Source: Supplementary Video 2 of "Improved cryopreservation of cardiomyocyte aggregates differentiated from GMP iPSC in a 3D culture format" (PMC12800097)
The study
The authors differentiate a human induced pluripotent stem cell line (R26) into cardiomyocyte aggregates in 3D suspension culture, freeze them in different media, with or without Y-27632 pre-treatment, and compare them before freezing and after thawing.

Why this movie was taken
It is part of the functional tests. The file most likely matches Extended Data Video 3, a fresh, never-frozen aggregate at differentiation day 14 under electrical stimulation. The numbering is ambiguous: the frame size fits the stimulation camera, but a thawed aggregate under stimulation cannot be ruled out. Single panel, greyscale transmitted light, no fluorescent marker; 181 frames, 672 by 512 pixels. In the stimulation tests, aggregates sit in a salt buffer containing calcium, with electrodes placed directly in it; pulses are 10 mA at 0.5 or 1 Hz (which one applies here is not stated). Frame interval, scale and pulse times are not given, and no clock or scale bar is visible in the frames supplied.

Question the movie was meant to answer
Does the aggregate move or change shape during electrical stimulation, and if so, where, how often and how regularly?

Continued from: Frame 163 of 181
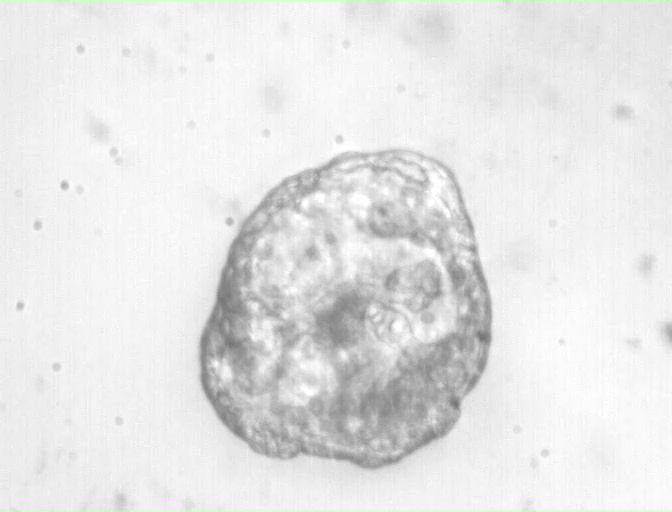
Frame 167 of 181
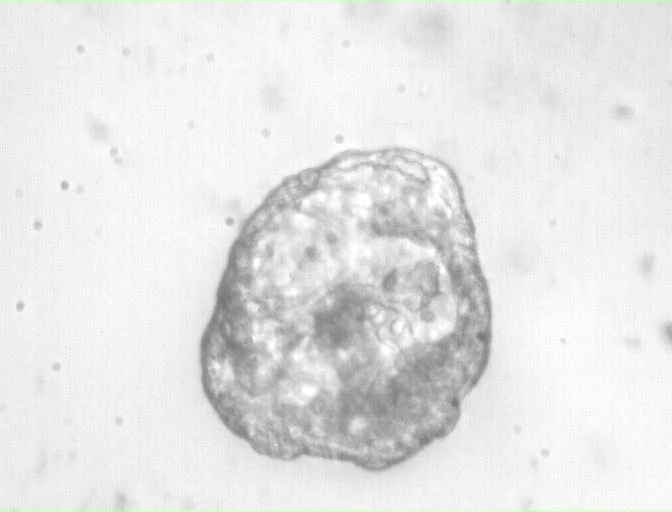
The aggregate fires a fifth contraction, again inside the predicted window. The tissue is still resting at frame 164. By 165 the dense core and the pale streaked band begin to shift, and through 167 the core darkens and spreads, dense tissue closes over the band, the vesicle-like bodies distort, and the lower lobe slides sideways and outward. Shortening therefore builds over about three frames, probably as calcium rises and more cross-bridges bind in coupled myocytes. A dark body at the pocket's edge sharpens, probably moving into focus. The flanks have moved little and the upper spots remain sharp, so the slower whole-body shift has yet to develop.

The four intervals are about 39, 38, 37 and 39 frames, with no missed or extra beat. Such regularity alone fits one-to-one pacing or a steady intrinsic pacemaker. A companion recording of this same aggregate helps: its beats come every 19 to 20 frames, about half this interval, although each still takes about as many frames to reach its greatest shift. The study stimulated at 0.5 and 1 Hz, so the pulses probably set both rhythms, with the slower rate used here; that would make each interval 2 s and the recording about 19 frames per second.

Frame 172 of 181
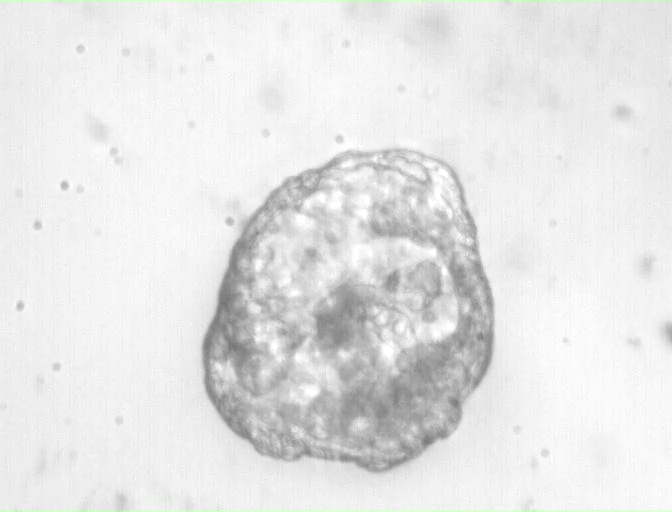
The aggregate carries its fifth contraction from the fast shape change into the slow whole-body shift, about 7 to 8 frames after onset. In small steps from frame 167 to 172, the flank beside the thinner upper tissue draws inward and the opposite flank moves outward by a similar amount. The upper spots blur and the small dark body in the pocket loses some contrast, so the tissue is probably rolling through the focal plane as well as translating.

The dense core stays dark, yet paler gaps open below it from about frame 169 and the vesicle-like bodies become slightly rounder. Some interior myocytes are probably already detaching cross-bridges as calcium falls, while the viscous interior relays their earlier pull to the rim; late-activated myocytes could also sustain the shift.

All five beats now share this order, so activation or mechanical layout looks stable. The flanks have not reversed by frame 172, so peak displacement is not yet established. The order itself says nothing about what starts each beat.

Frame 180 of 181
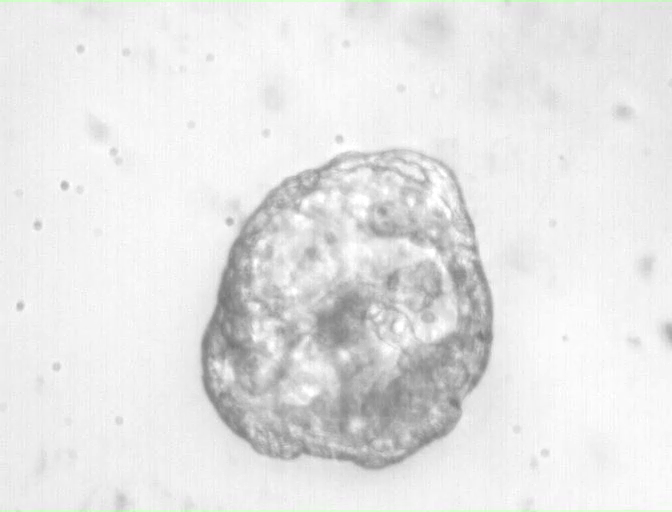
The aggregate turns from its fifth contraction into relaxation, with the interior again recovering before the whole body. The bodies in the clear pocket round up and the pale streaks below the dense core widen throughout, while the flanks keep shifting until about frame 175. The flank beside the thinner tissue then eases outward and the opposite one draws in. The dark body at the pocket's edge fades, probably as the tissue rolls back through focus.

Interior myocytes are probably clearing calcium and releasing cross-bridges, with elastic recoil and viscous drag delaying the rim. The turn comes about 10 frames after onset, the same as in the earlier beats, so contraction shows no slowing.

Recovery is unfinished at frame 180. Across the movie, the tissue contracts five times, about every 38 frames, by one repeatable path in which a brief lengthening of the outline precedes a sideways shift of the whole body. That shows coordinated, rhythmic contractility. Without pulse times this movie alone does not prove capture by the stimulus, although the half-length interval in the companion recording of the same aggregate makes capture likely.

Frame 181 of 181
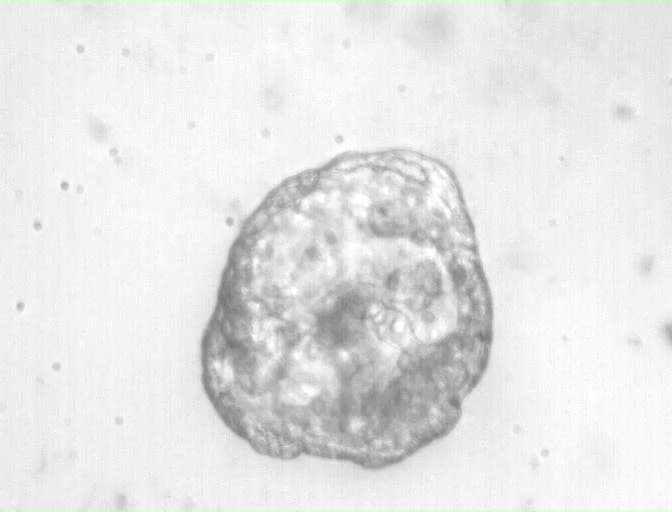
The aggregate is still relaxing from its fifth contraction when the movie ends, and this single-frame step shows no clear further movement. The vesicle-like bodies, the dense core, the upper spots and both flanks keep nearly the same positions. Fine texture looks crisper across much of the tissue, but with so little displacement this is more likely a change in video encoding than cells rolling back into focus.

Such a small step fits the slow creep of earlier relaxations, when myocytes are probably still lowering calcium and detaching cross-bridges against a viscous interior. It also shows no early re-excitation. Because recording stops here, full recovery after the fifth beat goes unseen, although the previous four recoveries suggest the resting layout would return. A sixth beat would not be due until about frame 200 to 205, so this ending neither strengthens nor weakens the case for pacing.

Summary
In cardiomyocytes generally, depolarisation raises cytosolic calcium, myosin pulls on actin, and gap junctions spread the excitation. This aggregate behaves as one such coupled network. It contracts five times, starting near frames 12, 51, 89, 126 and 165. Each beat begins with an abrupt change of shape over about three frames: the lower lobe and dense lower tissue slide sideways, the lobe and upper margin move outward, and the outline lengthens by about 0.6% without shrinking. The dense core and clear pocket hardly move at first, but the core darkens and the vesicle-like bodies crowd together. The whole body then shifts or rolls slowly, by 1.4 to 1.8% of its width, reaching its greatest displacement about 10 frames after onset in every beat. Shape and interior texture start recovering before the flanks turn back, and most recovery is done by about 15 to 20 frames after onset, probably through calcium clearance, cross-bridge detachment and elastic recoil. The tissue rests until the next beat, with no visible local twitch. The first four beats leave no obvious lasting deformation; the fifth relaxation is unfinished at frame 181.

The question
The movie answers the question largely. It clearly shows that the aggregate moves and changes shape: compare rest at frame 1 with early contraction at frame 53 and the whole-body shift at frame 60. The lower lobe and lower tissue travel furthest, the flanks somewhat less and the core and pocket least, although core and pocket change most in texture. Five beats occur in 181 frames, at intervals of about 39, 38, 37 and 39 frames, with no missed or extra beat. The sideways shift is about 15 to 20% smaller in the last three beats, but the outline lengthens nearly as much, so this is not clear fatigue. With no pulse marks or unstimulated period, this movie alone cannot show that stimulation causes the beats. Companion recordings make it likely: the same aggregate, in the same field, beats every 19 to 20 frames in Supplementary Video 3, with a similar rise in frames, and a second aggregate shows the same pair of rhythms in Supplementary Videos 4 and 5. Pulses at 0.5 and 1 Hz would explain this, making the present movie a 0.5 Hz recording at about 19 frames per second. The paper's titles list such pairs for thawed aggregates, so this sample may be thawed rather than fresh.

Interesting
First, the shape change peaks about 4 frames after onset, but the whole-body shift only at about 10. This could reflect viscoelastic delay, rocking on the dish or staggered activation. I am confident of the order, but not the cause. Simultaneous calcium imaging and displacement mapping, repeated with myosin inhibited, would separate electrical from mechanical delay.

Second, the aggregate lengthens and translates or rolls rather than shrinking evenly, as the flanks move in the same direction and upper spots blur. Uneven myocyte distribution or contact with the dish could cause this. The shift is clear, rolling only probable. Volumetric imaging, troponin T staining and recording the aggregate embedded in soft gel would test it.

Third, a clear pocket holds rounded bodies that deform with each beat and recover. It could be a fluid-filled cavity; cardiac organoids made from human embryonic stem cells can form one [PMC9773542]. It may instead hold non-myocyte lining or dying cells. Its identity is speculative. Sections stained for endothelial, epithelial and apoptotic markers, plus dye penetration, would help.

